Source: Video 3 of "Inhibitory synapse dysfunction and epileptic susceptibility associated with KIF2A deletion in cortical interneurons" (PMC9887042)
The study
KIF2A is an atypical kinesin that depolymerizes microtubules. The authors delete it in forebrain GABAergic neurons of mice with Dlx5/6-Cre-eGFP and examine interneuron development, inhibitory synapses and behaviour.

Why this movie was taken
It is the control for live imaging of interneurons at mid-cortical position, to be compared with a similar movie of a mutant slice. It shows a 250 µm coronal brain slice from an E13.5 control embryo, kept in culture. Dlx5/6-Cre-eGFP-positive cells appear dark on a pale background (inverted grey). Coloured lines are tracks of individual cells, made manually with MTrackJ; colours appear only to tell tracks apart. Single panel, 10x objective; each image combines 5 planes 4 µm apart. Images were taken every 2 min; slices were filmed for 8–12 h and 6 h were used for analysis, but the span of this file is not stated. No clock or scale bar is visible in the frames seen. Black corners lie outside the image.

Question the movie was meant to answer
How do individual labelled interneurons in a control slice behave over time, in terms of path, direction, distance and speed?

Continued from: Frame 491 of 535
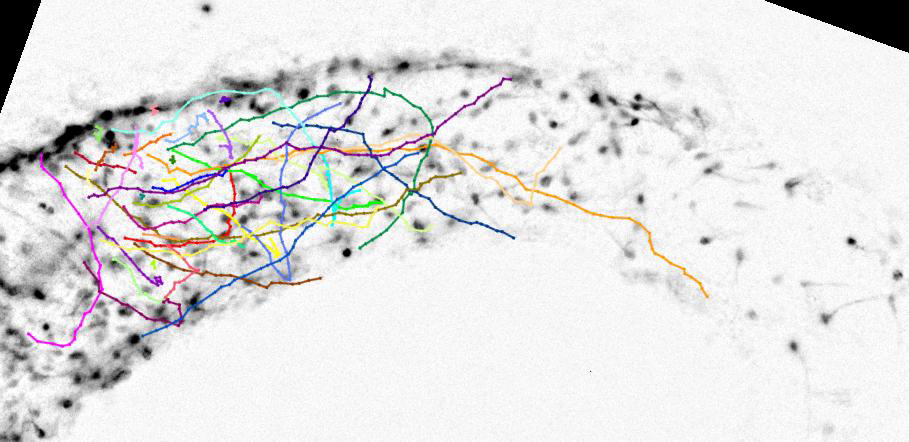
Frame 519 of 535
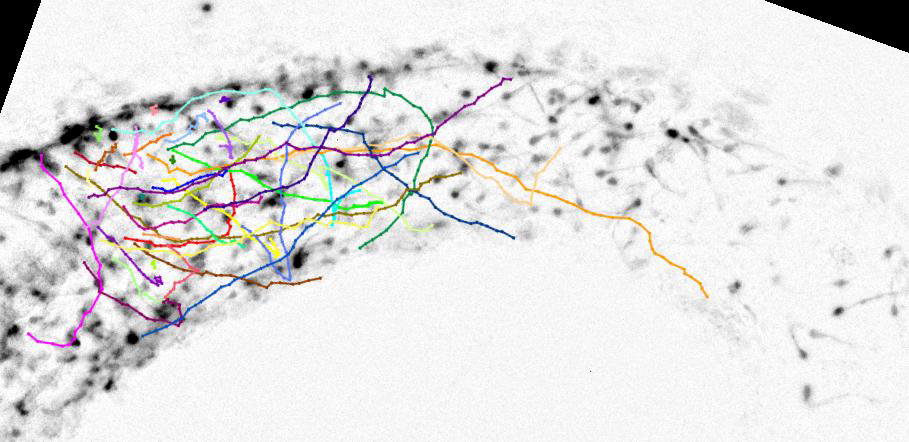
The vanguard interneurons push forward again in the superficial territory, then compact. A group of elongated cells with long forward processes slides outward and slightly inward over roughly the first half of the interval. By about two-thirds, a compact soma sits near its front and barely moves afterward, consistent with a nuclear advance followed by a pause. Behind it, formerly sparse tissue fills with small somata bearing processes at varied angles, many slanting inward. The front is therefore thickening as cells leave the superficial route, although focus probably reveals some of them.

At the far deep edge, a soma creeps, then moves inward near mid-interval along its process, trailing a thin process back toward the pia. A diffuse body meanwhile drifts up beside it; the two overlap, and by the last quarter two compact somata stand apart. The upper keeps the trailing process, while the lower carries the inward one, now bent outward at its far end. Overlap hides which cell is which, so the encounter may have split their headings or merely brought a second cell into focus. A neighbouring cell shifts outward in steps.

Near the entry, several deep-margin somata hold position while others come and go from view. No track lengthens.

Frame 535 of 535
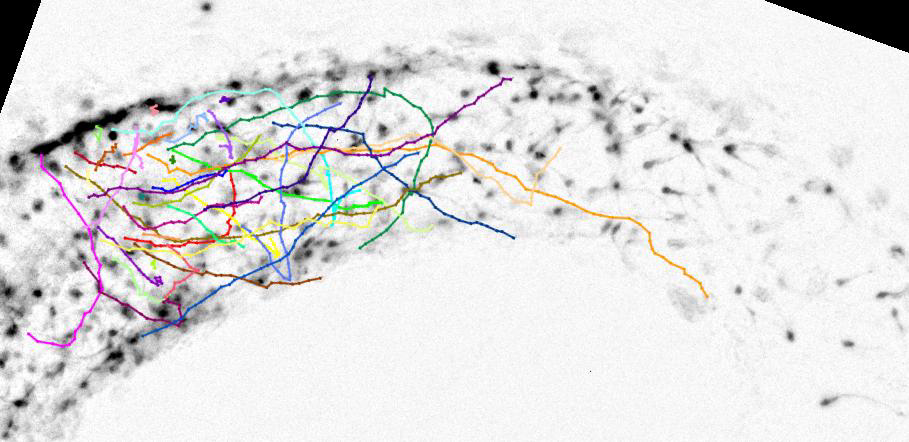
The most advanced deep interneuron changes heading, and its leading process again moves first. The deeper of the two somata at the far edge already holds a long process outward at the start; the soma rounds up and stays still through the first half while the process lengthens slightly, then advances along it. Its companion slips back toward the pia as its thin process on that side shortens. In other work, interneurons can reverse in this way, the trailing process becoming the new leading one [PMC4396449]. The two cells thus leave their meeting in different directions.

In the superficial territory, elongated cells pass through a brief string-like alignment, then end as compact somata with forward processes fanned ahead, while others below slant inward. The densely packed band near the entry draws forward at its trailing end from mid-interval, probably a collective shift along the stream, though individual cells cannot be separated.

No track lengthens. Over the whole movie, control interneurons thus invade the cortex by individually timed bursts, pauses and reversals, with net outward spread. KIF2A's part in this requires comparison with the mutant.

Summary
Interneurons marked by Dlx5/6-driven eGFP invade the cortex from the entry side, each polarising a leading process and moving its soma in bursts separated by pauses. At frame 1 they form a crowded entry zone and a thin superficial stream; by frame 535 they populate much of the cortical arc. Around frames 69–159, cells turn inward, tangentially or toward the presumed pia, exchanging between superficial and deeper territories. Between about frames 195 and 255, front-runners fork and bend their processes, and somata follow; at 226–235 one soma waits behind a swelling in its leading process, then jumps into its place within about three frames. Pioneers meet near frames 287–363, then disperse by about 387. Later, separate vanguard cells curve inward, and a deep pair splits along different headings (463–491). In other work, rear actomyosin contraction, with limited microtubule pulling, drives such jumps [PMC4396449]; neither is visible here. At 2 min per frame the file would last about 17.8 h, longer than the stated 8–12 h. No frames are repeated, and the overview movie of the same slice has the same 535 frames although it is described as 8 h at 2-min intervals. The interval or duration must therefore differ from what is stated, so frame numbers are safer than hours.

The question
Partly answered. Control interneurons follow individual, often curved paths, with net outward spread from the entry. Headings vary: tangential runs, inward dives, climbs toward the pia and reversals all occur (frames 117–255; accumulated tracks at 341). Distance ranges from almost none to long routes, the tracked pioneer's, followed from about frame 155 to 400, being among the longest. Speed is uneven, with waits and leaps (117, 195, 255, 341). Absolute distances and speeds cannot be given without a scale bar and secure timing. Tracks are manual and flattened from a thin stack. Tracking thins out after about frame 310, when only a few cells are still followed, and ends near frame 423, so late migration is described only by eye. KIF2A's role needs the mutant movie.

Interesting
Pioneers gather and then part (287–387), and the deep pair separates along different headings after overlapping (463–491). This could mean brief adhesion followed by contact repulsion. Confidence is low to moderate, since overlap and a shared substrate could explain it. Sparse two-colour labelling with 3D imaging, then blocking candidate contact receptors, would test it.

Several vanguard cells hook their processes inward before their somata follow (341–413), suggesting a shared cue or radial-glial guidance at the advanced front. Confidence is moderate for process before soma, low for the cue. Co-label radial glia, and block candidate cues such as Cxcl12, which in other work comes from the deep proliferative and intermediate zones and attracts interneurons [PMC4396449].

Somata interconvert with diffuse, grainy bodies. One such body sharpens into a soma (36–69), a front-runner fades beside another (234–259), two vanguard somata turn grainy (452–478), and the tracked pioneer merges with diffuse bodies and fades (394–463). Cells crossing the limits of the thin imaged stack is the simplest reading; flattening at the slice surface or death is possible for those that fade. Confidence is moderate for focus, low for death. A deeper stack with a live caspase-3 reporter would separate them, and such endings should not be counted as pauses.

